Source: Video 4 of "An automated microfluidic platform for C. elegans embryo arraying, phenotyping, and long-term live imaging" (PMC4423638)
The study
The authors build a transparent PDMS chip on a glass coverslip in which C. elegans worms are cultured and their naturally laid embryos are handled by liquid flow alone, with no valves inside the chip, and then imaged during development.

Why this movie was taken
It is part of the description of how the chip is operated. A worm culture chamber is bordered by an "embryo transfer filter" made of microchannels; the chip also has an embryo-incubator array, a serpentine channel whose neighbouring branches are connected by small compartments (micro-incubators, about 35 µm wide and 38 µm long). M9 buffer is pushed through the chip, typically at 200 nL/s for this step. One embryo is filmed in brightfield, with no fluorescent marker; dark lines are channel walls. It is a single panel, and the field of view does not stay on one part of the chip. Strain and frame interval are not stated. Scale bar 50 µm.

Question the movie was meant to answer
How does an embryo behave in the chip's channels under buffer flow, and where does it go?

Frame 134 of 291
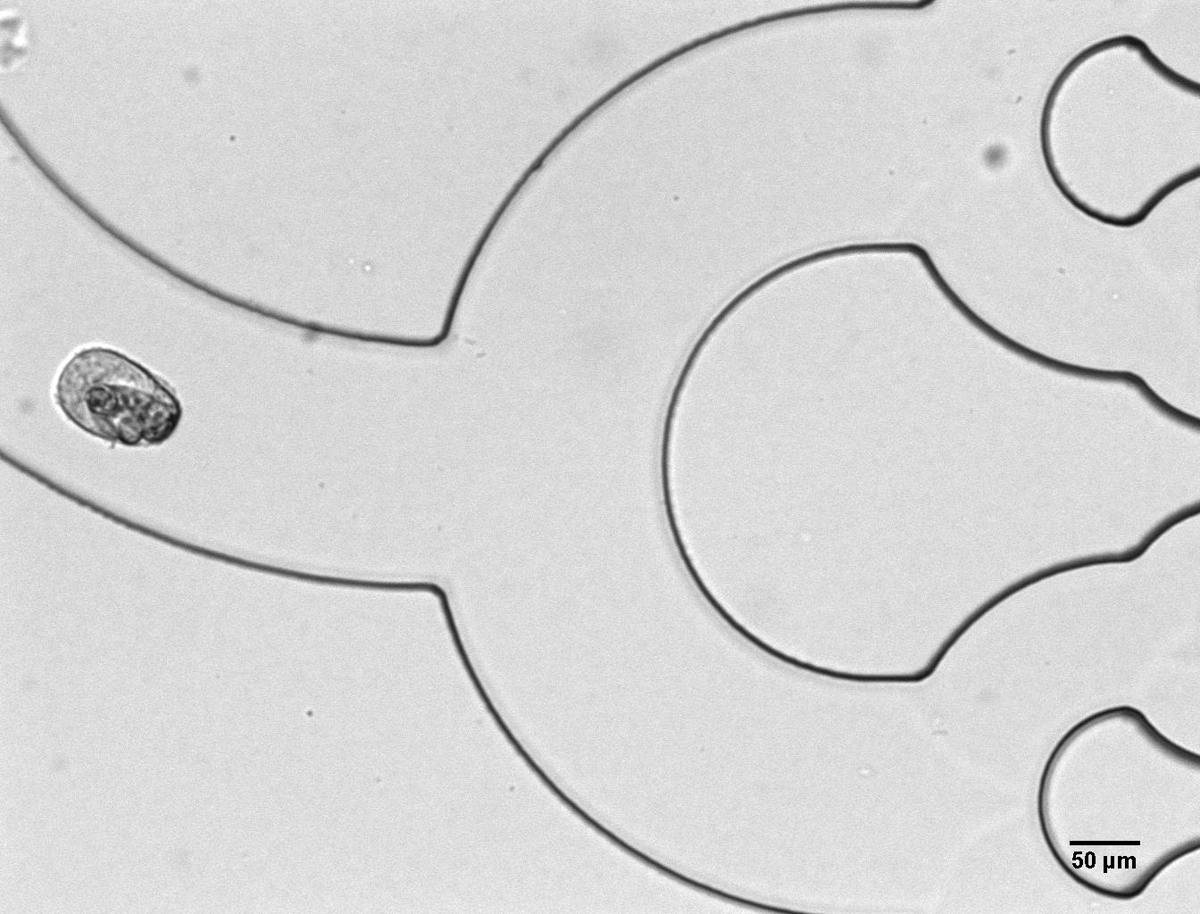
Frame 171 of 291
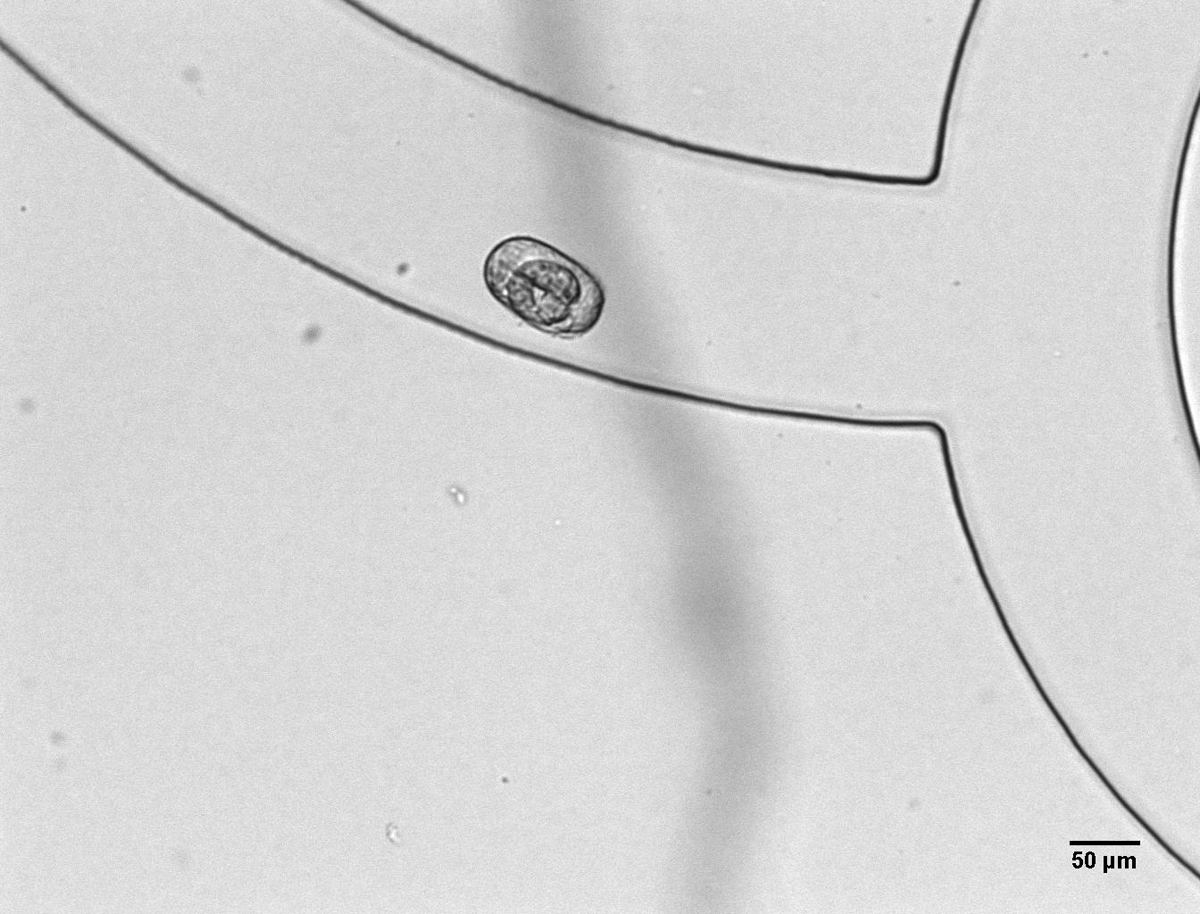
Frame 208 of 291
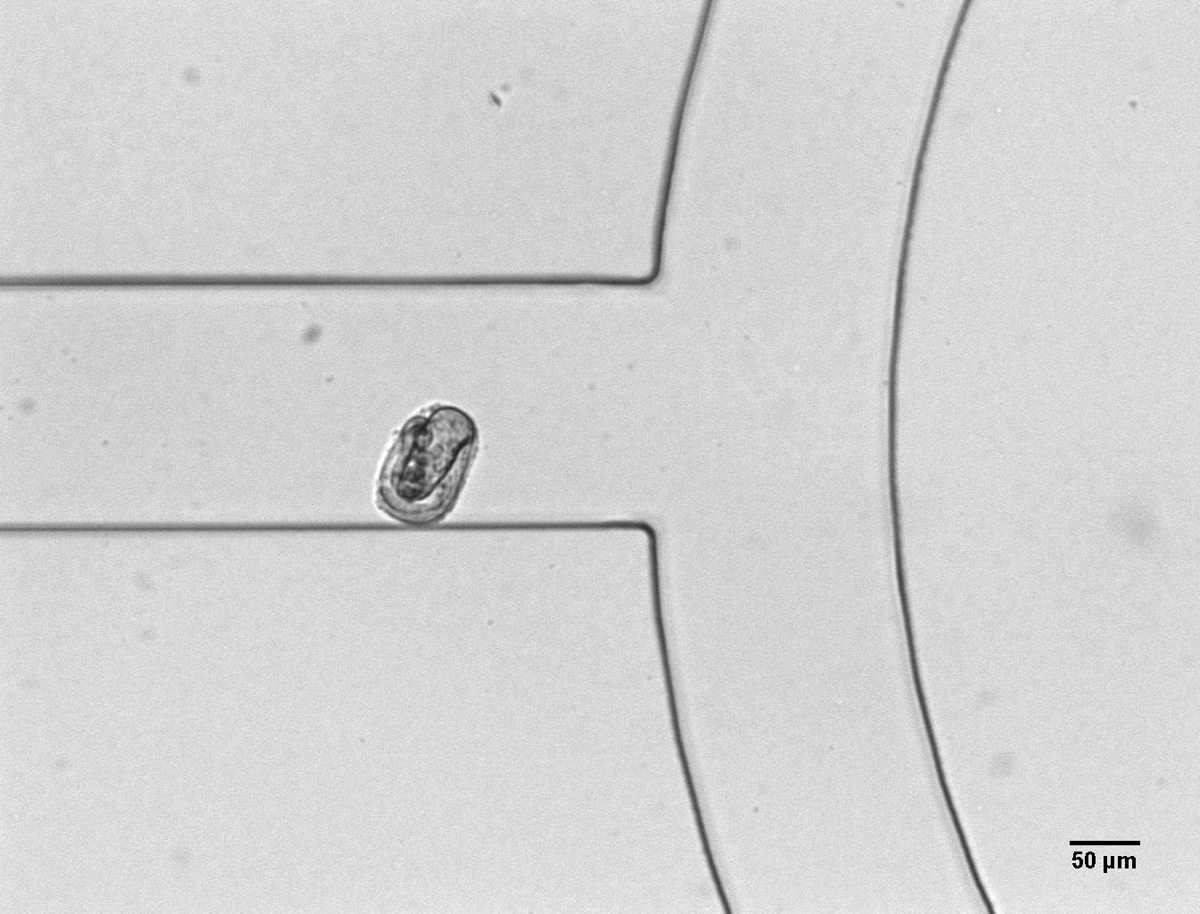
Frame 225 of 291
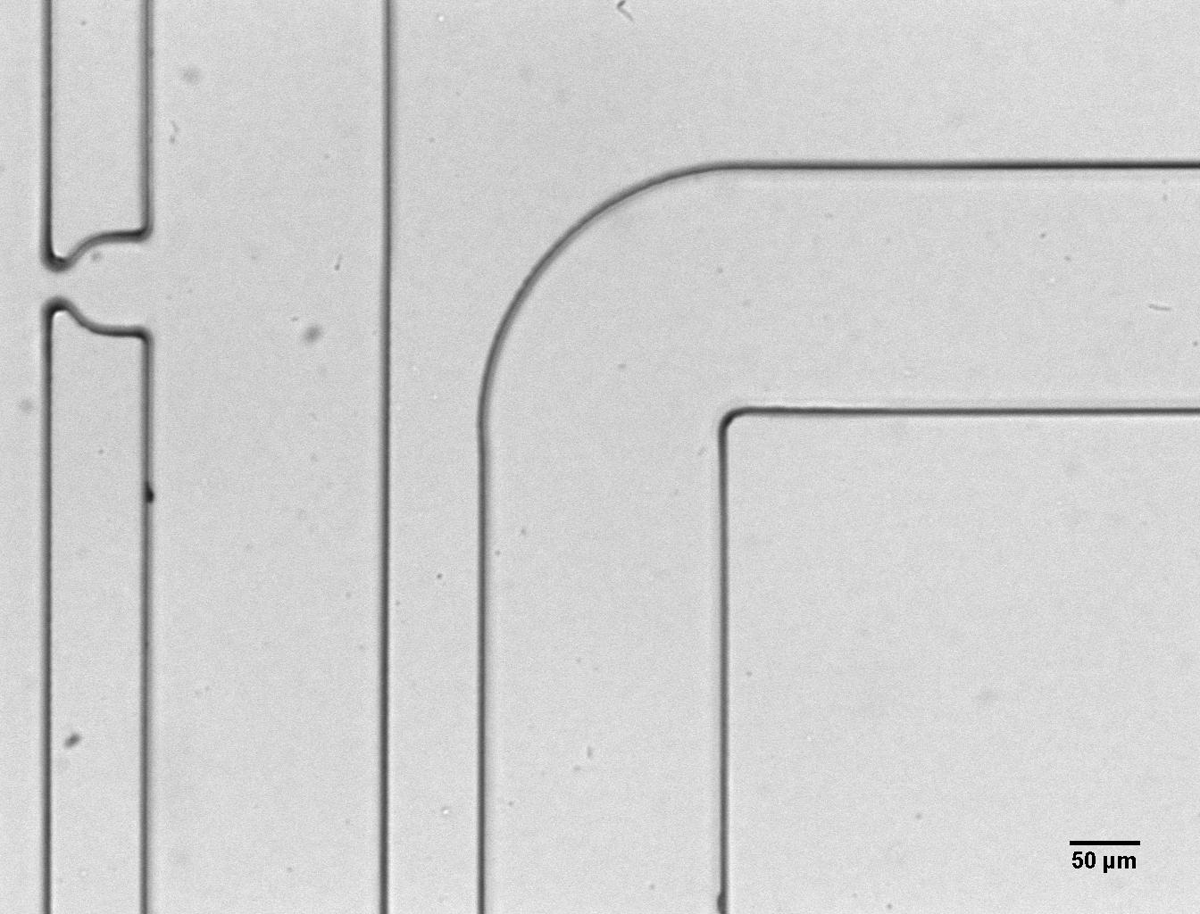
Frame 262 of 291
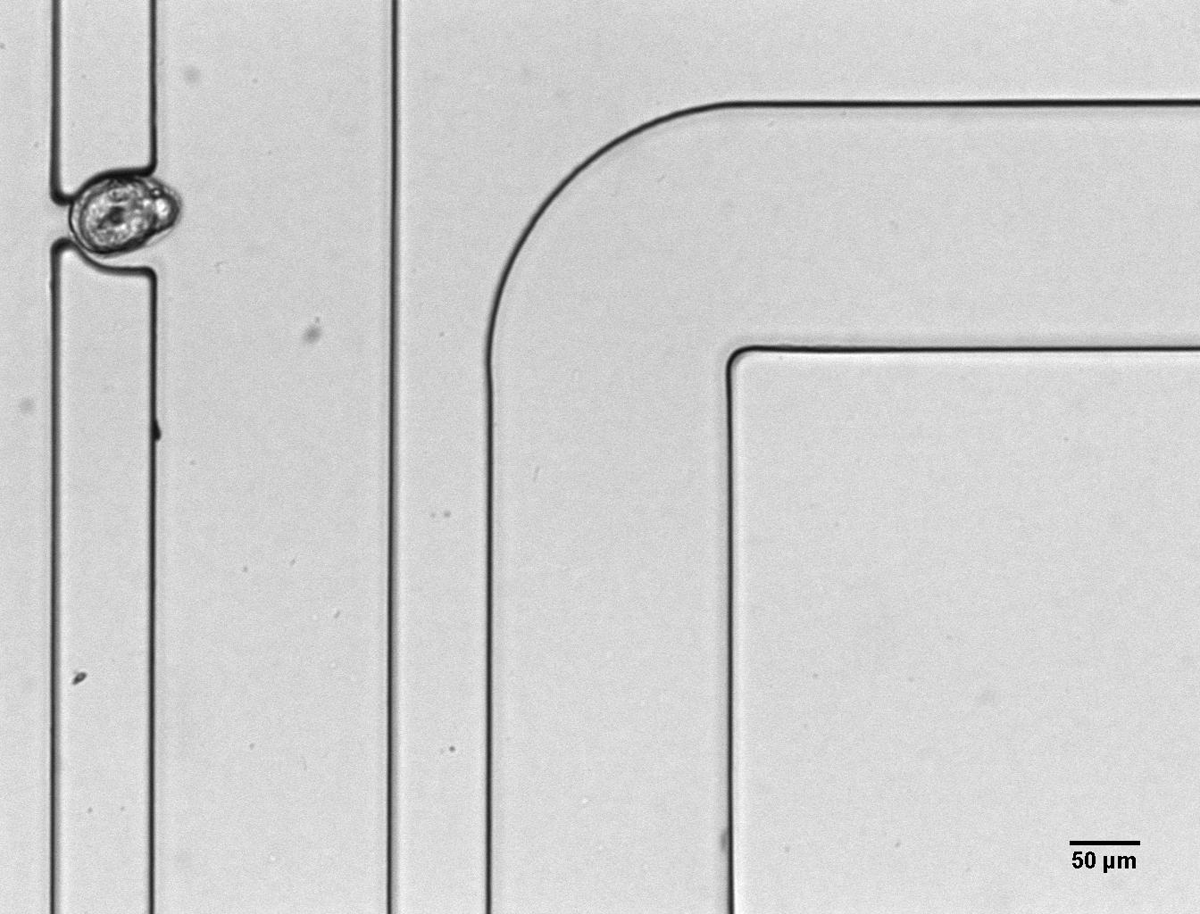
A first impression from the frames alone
The embryo keeps to the left-hand wall (facing downstream) from the second junction on, and that wall is the one with the compartments. Seen: the embryo runs midchannel after the first junction (134-150), meets the left-hand corner at the second (158), then follows the left-hand wall of each later arm (166-208) and the left-hand inner corner of the bend (216). It reappears beside the compartment-side wall and lodges there by 249. If the unseen stretch is one U-turn, the left-hand wall of the supply channel becomes that compartment wall. Inference: laminar flow preserves each embryo's side, and because the egg spans a large part of the channel width, contact with the wall limits how close its centre can come. The branch of the filter tree an embryo leaves from could then decide whether it arrives at the trapping wall or the opposite one. The notes report wall-hugging segment by segment but do not link it to the entry branch.

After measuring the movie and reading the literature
Egg keeps one side on way to trap
One worm egg washed through a chip stayed on the left-hand side from the second channel junction to its trap, as smooth flow predicts, and in another movie four of four eggs at different positions across the channel were trapped anyway.

The deciding test, an egg entering from a mirror-image branch, is in none of the five other movies opened and could not be run. What follows is one egg plus a simple flow model.

Eggs laid in this chip are flushed through a tree of merging channels into a serpentine lined with egg-sized traps. The first reader saw the egg keep to the left-hand wall from the second junction on, and noted that this wall carries the first trap. That holds for this egg, if 'wall' means the left third of the channel: 51 of 51 frames in five measured windows lie in the left half.

With 0 the left wall and 1 the right, the egg rode at about 0.78 in the first arm, 0.42-0.46 after the first merge, 0.23-0.31 after the second, 0.22-0.26 after the third, and 0.30 past the bend. It returned at 0.29. Two frames (135, 168) gave outlying values that the images contradict. Wide views show the hidden stretch is one U-turn leading the left wall to the first trap.

Smooth flow predicts this. In a merge of equal arms, contents of the left arm fill the left half. Starting from 0.77-0.79 the calculation gives about 0.44, then 0.27, as seen; for the third merge it gives 0.17-0.18. The egg stays further out, within the range its body size allows (0.19-0.29). Two measurements sit less well: it shifts outward by 0.06 at the bend, and afterwards it is clear of the wall, so contact cannot be holding it there. Weak inertia is not excluded.

Whether the starting branch matters to trapping was not tested directly. The evidence leans against it. In Video 1, 4 of 4 eggs starting 0.27-0.63 of the width from the trap wall lodge, but only one came near the far side, and all four traps face the same way. The supplement's flow ratio of 13.5 and reported capture of about 100% imply an undrawn strip of 0.13-0.14, too narrow for an egg's centre. Traps also alternate sides.

The paper plots the last approach along the trap wall (Fig 2c) and streamlines entering a trap (Fig 1c); I found nothing on the tree. The nearest opened work states the same principles: particles follow streamlines, and finite size restricts which are available. In another embryo chip position does decide capture, because its traps draw less flow. Only the application to this tree is new. Whether branch mattered in the authors' weaker design, where half the eggs were lost, is a guess.

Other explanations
1. Inertial or Dean migration at bends. Against: 0.42-0.46 along the curved arm in 138-150 and 0.23-0.31 along the next, with the main step at the merge. For: the small 0.24 to 0.30 shift round the bend, and Re about 3. As main cause 0.07; as a small contributor, not excluded.
2. Suction by the open incubator. Against: side-keeping starts at frame 158, far upstream. It explains only 247-249. As main cause 0.02.
3. Chance. Against: 51 of 51 measured frames in five windows on the left half; two merges match the model. But n = 1 egg. 0.04.
4. Adhesion or settling to the wall. Against: the egg tumbles and moves freely, and is at times clear of the wall. 0.01.
5. Stage motion or splicing. Against: egg and walls are measured within the same frame, and no frames are duplicated. 0.01.

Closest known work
Nearest opened: PMC6445139 (passages). Low-Re particles follow streamlines; trap efficiency depends on flow share and a finite-radius effective area. Same principle; no converging tree or embryos.
- PMC9943735 (passages): spiral C. elegans embryo chip; objects near the outer wall are trapped, those near the inner wall bypass. Same: position versus trap wall. Differs: Dean focusing at 1 mL/min and traps taking the smaller flow share, so position matters.
- PMC4661846 (passages): at a main/trap resistance ratio of 3.5 and above, streamlines are directed to the trap. Same reason side would cease to matter; yeast-sized simulation.
- PMC4423638 (source, opened): same chip, trapping explained by flow ratio.
- Not opened, abstracts only: PMC5002493 (cells from one branch align along one sidewall, pinched flow) and PMC11727769 (hydrodynamic filtration).
Left as new: only the application, one egg's side traced through three merges of this collection tree.

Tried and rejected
- First segmentation script returned no egg; redone.
- First Video 1 tracker picked up walls; redone by background subtraction.
- Looked for a mirror-branch egg: none in the sampled frames of Videos 3 and 11.
- Full arrays in Videos 6 and 12 show traps of both handedness can be filled, but not the eggs' paths or misses, so I do not use them as an efficiency test.
- Bend-driven migration as main cause: not favoured, though a small outward shift at the bend remains unexplained.
- No speed or absolute-distance claims: frame interval not stated, scale bar doubtful.

